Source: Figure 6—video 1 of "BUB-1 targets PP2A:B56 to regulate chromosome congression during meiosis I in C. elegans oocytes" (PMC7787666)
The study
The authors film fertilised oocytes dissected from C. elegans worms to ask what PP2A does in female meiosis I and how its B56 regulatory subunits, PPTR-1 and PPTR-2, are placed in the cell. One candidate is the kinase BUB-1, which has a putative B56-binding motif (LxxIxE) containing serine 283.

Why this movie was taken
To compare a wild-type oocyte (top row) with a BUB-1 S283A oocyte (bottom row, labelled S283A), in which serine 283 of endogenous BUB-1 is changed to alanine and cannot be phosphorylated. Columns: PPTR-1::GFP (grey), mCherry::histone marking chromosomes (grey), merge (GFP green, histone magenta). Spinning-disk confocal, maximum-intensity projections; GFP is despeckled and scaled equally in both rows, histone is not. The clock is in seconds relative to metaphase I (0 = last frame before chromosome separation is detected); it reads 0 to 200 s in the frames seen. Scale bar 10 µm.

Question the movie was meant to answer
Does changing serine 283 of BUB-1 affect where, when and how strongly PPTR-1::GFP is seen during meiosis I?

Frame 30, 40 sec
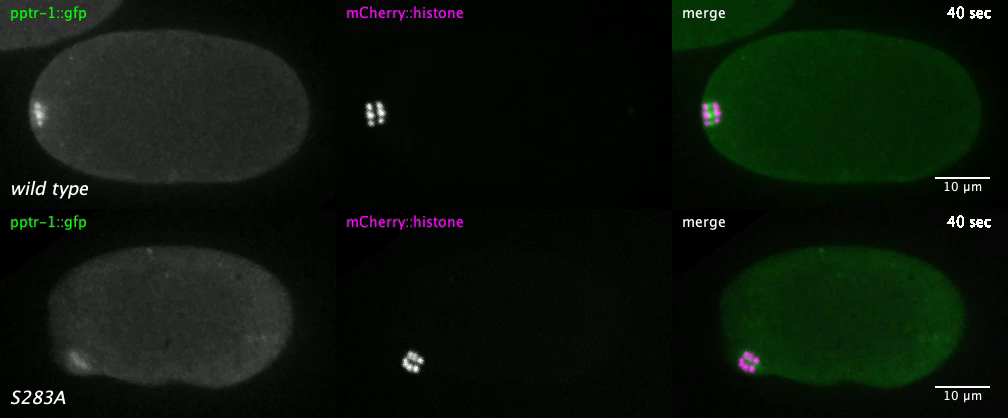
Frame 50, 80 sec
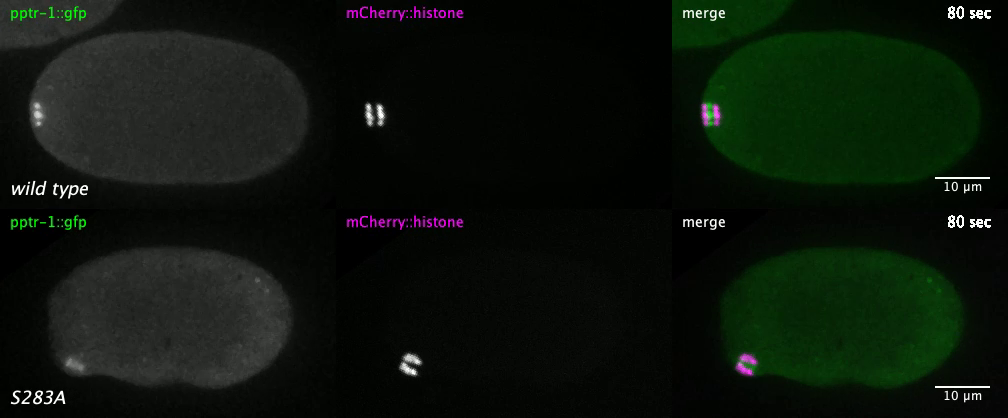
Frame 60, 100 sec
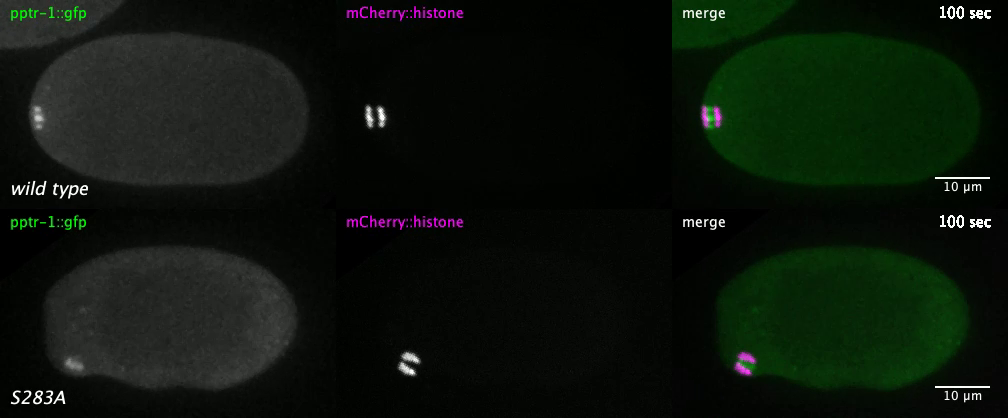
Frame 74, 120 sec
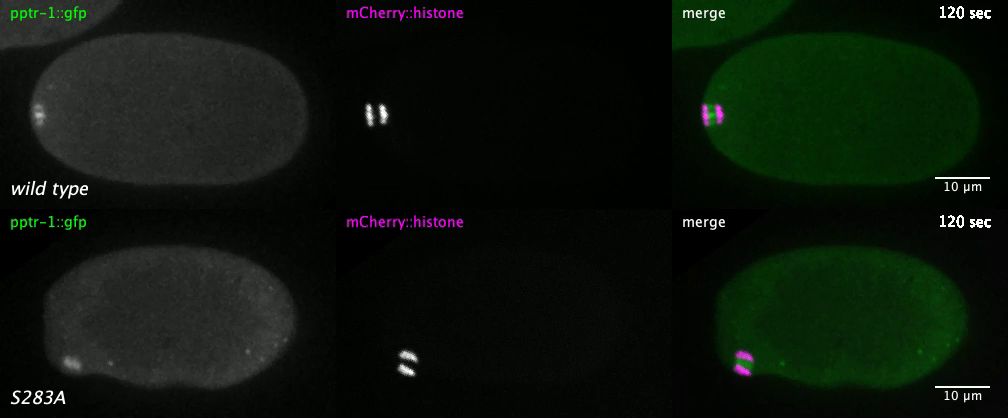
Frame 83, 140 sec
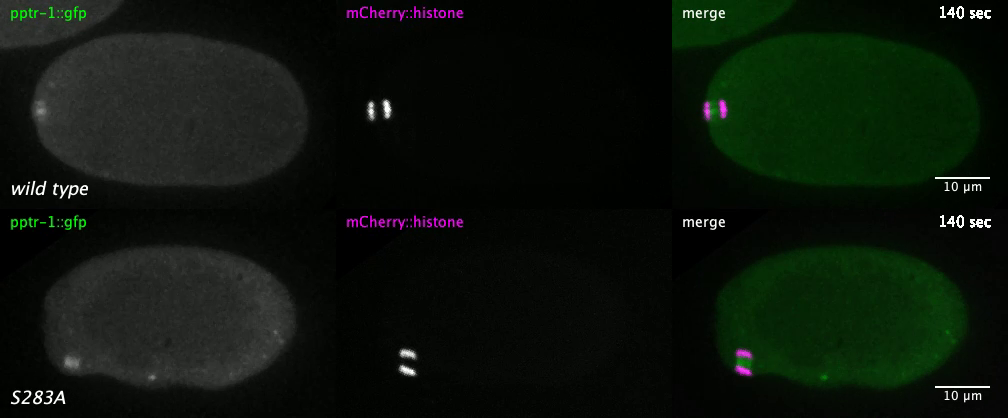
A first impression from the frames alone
S283A changes the timing of the central PPTR-1 pool as well as its size: it builds late and outlasts the wild-type pool. Seen: wild-type PPTR-1 is bright from metaphase, falls from 100 s and is almost at cytoplasmic level by 200 s. The S283A patch starts weak, brightens between 40 and 100 s, equals wild type at about 140 s and is brighter from 160 s. A simple loss of affinity predicts a scaled-down copy of the wild-type curve, so the changed shape is unexplained. Inference: there may be a second, later route to the central spindle that does not need phosphorylated S283. Alternatively, B56 recruited by phospho-BUB-1 may promote removal of its own docking platform, so weak docking would let the platform persist. Different staging, spindle tilt and one oocyte per genotype are ordinary alternatives.

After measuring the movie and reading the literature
Weak phosphatase signal in one mutant fades later
In the one filmed oocyte whose BUB-1 cannot be phosphorylated at serine 283, a dim phosphatase-subunit patch between the separating chromosomes faded about 50 seconds later than in its paired control, but two of four control oocytes faded at about the same clock time, two other mutant movies did not repeat it, and the paper's average curves merge rather than cross clearly.

What cannot be settled here comes first: the movie holds one S283A oocyte, no second PPTR-1 S283A movie is listed, and nobody followed BUB-1 or its phosphorylation over time in S283A.

PPTR-1 is a B56 subunit that brings the phosphatase PP2A to the region between homologous chromosomes, mainly by docking on BUB-1. The first reader saw the S283A patch build late and outlast wild type.

In this pair that is present. The gap signal falls from about 130 to 7 grey levels in wild type, half lost at 128 s. In S283A it holds near 55, reaches 71 at 100 s, crosses wild type between 120 and 140 s and is half lost at 181 s. Noise is about 1.5 levels. Chromosome separation matches at each time, cytoplasm is steady and nothing saturates. The late build is partly redistribution: signal over the whole spindle falls and then plateaus as a haze gathers into a bar, and by that measure the two oocytes converge rather than clearly cross.

As a genotype effect it is weaker. Four wild-type PPTR-1 oocytes are half lost at 127, 128, 176 and 184 s. One is later than S283A by clock and another by chromosome separation, but none by both, so ordinary variation is plausible and not proven. Outlasting repeats in 0 of 2 other S283A movies. Against my reading, the gap peak comes at a larger separation than in the control in 3 of 3 S283A movies, and at 100 s against 20 to 60 s in 4 of 4 PPTR-1 wild types. With the brightest pixels instead, the S283A peak time lies within the wild-type range.

The source paper's Figure 6B shows mean S283A signal starting near half and falling without build-up. It is not an exact scaled copy: the ratio is about 0.5 to 100 s and 0.88 at 140 s, while the motif-dead mutant stays near 0.3 before dropping. Errors overlap late, and the passages read do not discuss timing.

A BUB-1-independent route is unlikely: no comparable patch appears in one bub-1(RNAi) and one motif-dead oocyte. Self-removal of the platform has no direct support, although delayed PPTR-1 loss is plotted for the kinase-domain mutant, which keeps its motif. The surviving idea is inferred: unphosphorylated motif still binds B56 weakly, so the mutant may follow BUB-1, which peaks at early anaphase, while wild type also follows phosphorylation. PAA-1 does not support it. The logic resembles Cdk1-controlled docking on RepoMan.

I commit, at about 55%, to loss of the already published early pool plus variation between oocytes.

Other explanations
1. Residual docking on BUB-1 that does not need phosphorylation, changing curve shape (about 28%). For: unphosphorylated peptide binds PPTR-2, more weakly than phosphopeptide (Fig 5F); Cdk1 phosphorylates S283 in vitro; BUB-1 levels peak at early anaphase and it then leaves (PMC6679583); the S283A ratio rises for PPTR-1 and PPTR-2 but not in the motif-dead mutant; the gap peak is at a larger separation in 3 of 3 S283A movies. Against: the PAA-1 ratio is flat near 0.5 then falls to 0.15; this idea predicts convergence, not the two-fold excess at 180 s; chromosome-bound PPTR-2 overlaps the gap; Fig 6D shows S283A and motif-dead PPTR-2 curves alike. Mechanism inferred, untested.
2. Platform persistence because B56 promotes removal of its own dock (about 10%). For: late PPTR-1 retention can occur in a bub-1 mutant; Fig 7-supp 1B has the kinase-domain mutant above wild type from about 120 to 200 s (half-loss 202 vs 176 s in the movie). Against: that mutant keeps its B56 motif; MDF-1 in L282A,V285A is gone by 200 s as in wild type. BUB-1 itself was not followed in S283A.
3. A second BUB-1-independent route (under 5%). Against: no comparable central patch in 1 of 1 bub-1(RNAi) (gap at most 19) or 1 of 1 L282A,V285A oocyte (gap at most 29 early, 10-16 in anaphase).
4. Wrong staging, bleaching, saturation, scaling: excluded as causes for this pair. Depth or tilt in a maximum projection: not excluded for level, especially at 0-20 s.

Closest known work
Nearest: PMC7787666 (source, opened), same genotype, reporter and mean curve; left as new is only a tentative difference in timing of the gap pool, seen in one PPTR-1 oocyte.
PMC6679583 (opened, passages): BUB-1 levels in the oocyte central spindle peak at early anaphase and are lost in late anaphase; no B56 or S283A.
PMC4703885 (opened, passages): Cdk1 phosphorylation of RepoMan enhances PP2A-B56 recruitment and Cdk1 loss reverses it; same logic, human mitosis, different scaffold, no late residual curve.
PMC6715587 (opened, passages): phospho-enhanced B56 recruitment to BUBR1 and a phospho-independent motif; human kinetochores.
PMC10156168 (opened, passages): later work on BUB-1 and PLK-1 in the same oocytes; S283A not found.
PMC10155811, PMC7072534, PMC12357305: search openings only.

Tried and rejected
Rejected as causes of the crossover: wrong staging, bleaching, saturation, repeated frames, gap-box choice. Rejected: a build-up of total spindle PPTR-1. Not seen: BUB-1-independent recruitment (1 bub-1(RNAi) and 1 L282A,V285A oocyte). An exact scaled copy fails for this pair and, strictly, for the Figure 6B means, but roughly holds for PAA-1 up to 160 s. Limits: compressed 8-bit projections, one oocyte per genotype per movie, wild types from different movies with different scaling, some of their frames saturated at peak (which can shift their peak and half-loss times), Figure 6B read by eye at low resolution.

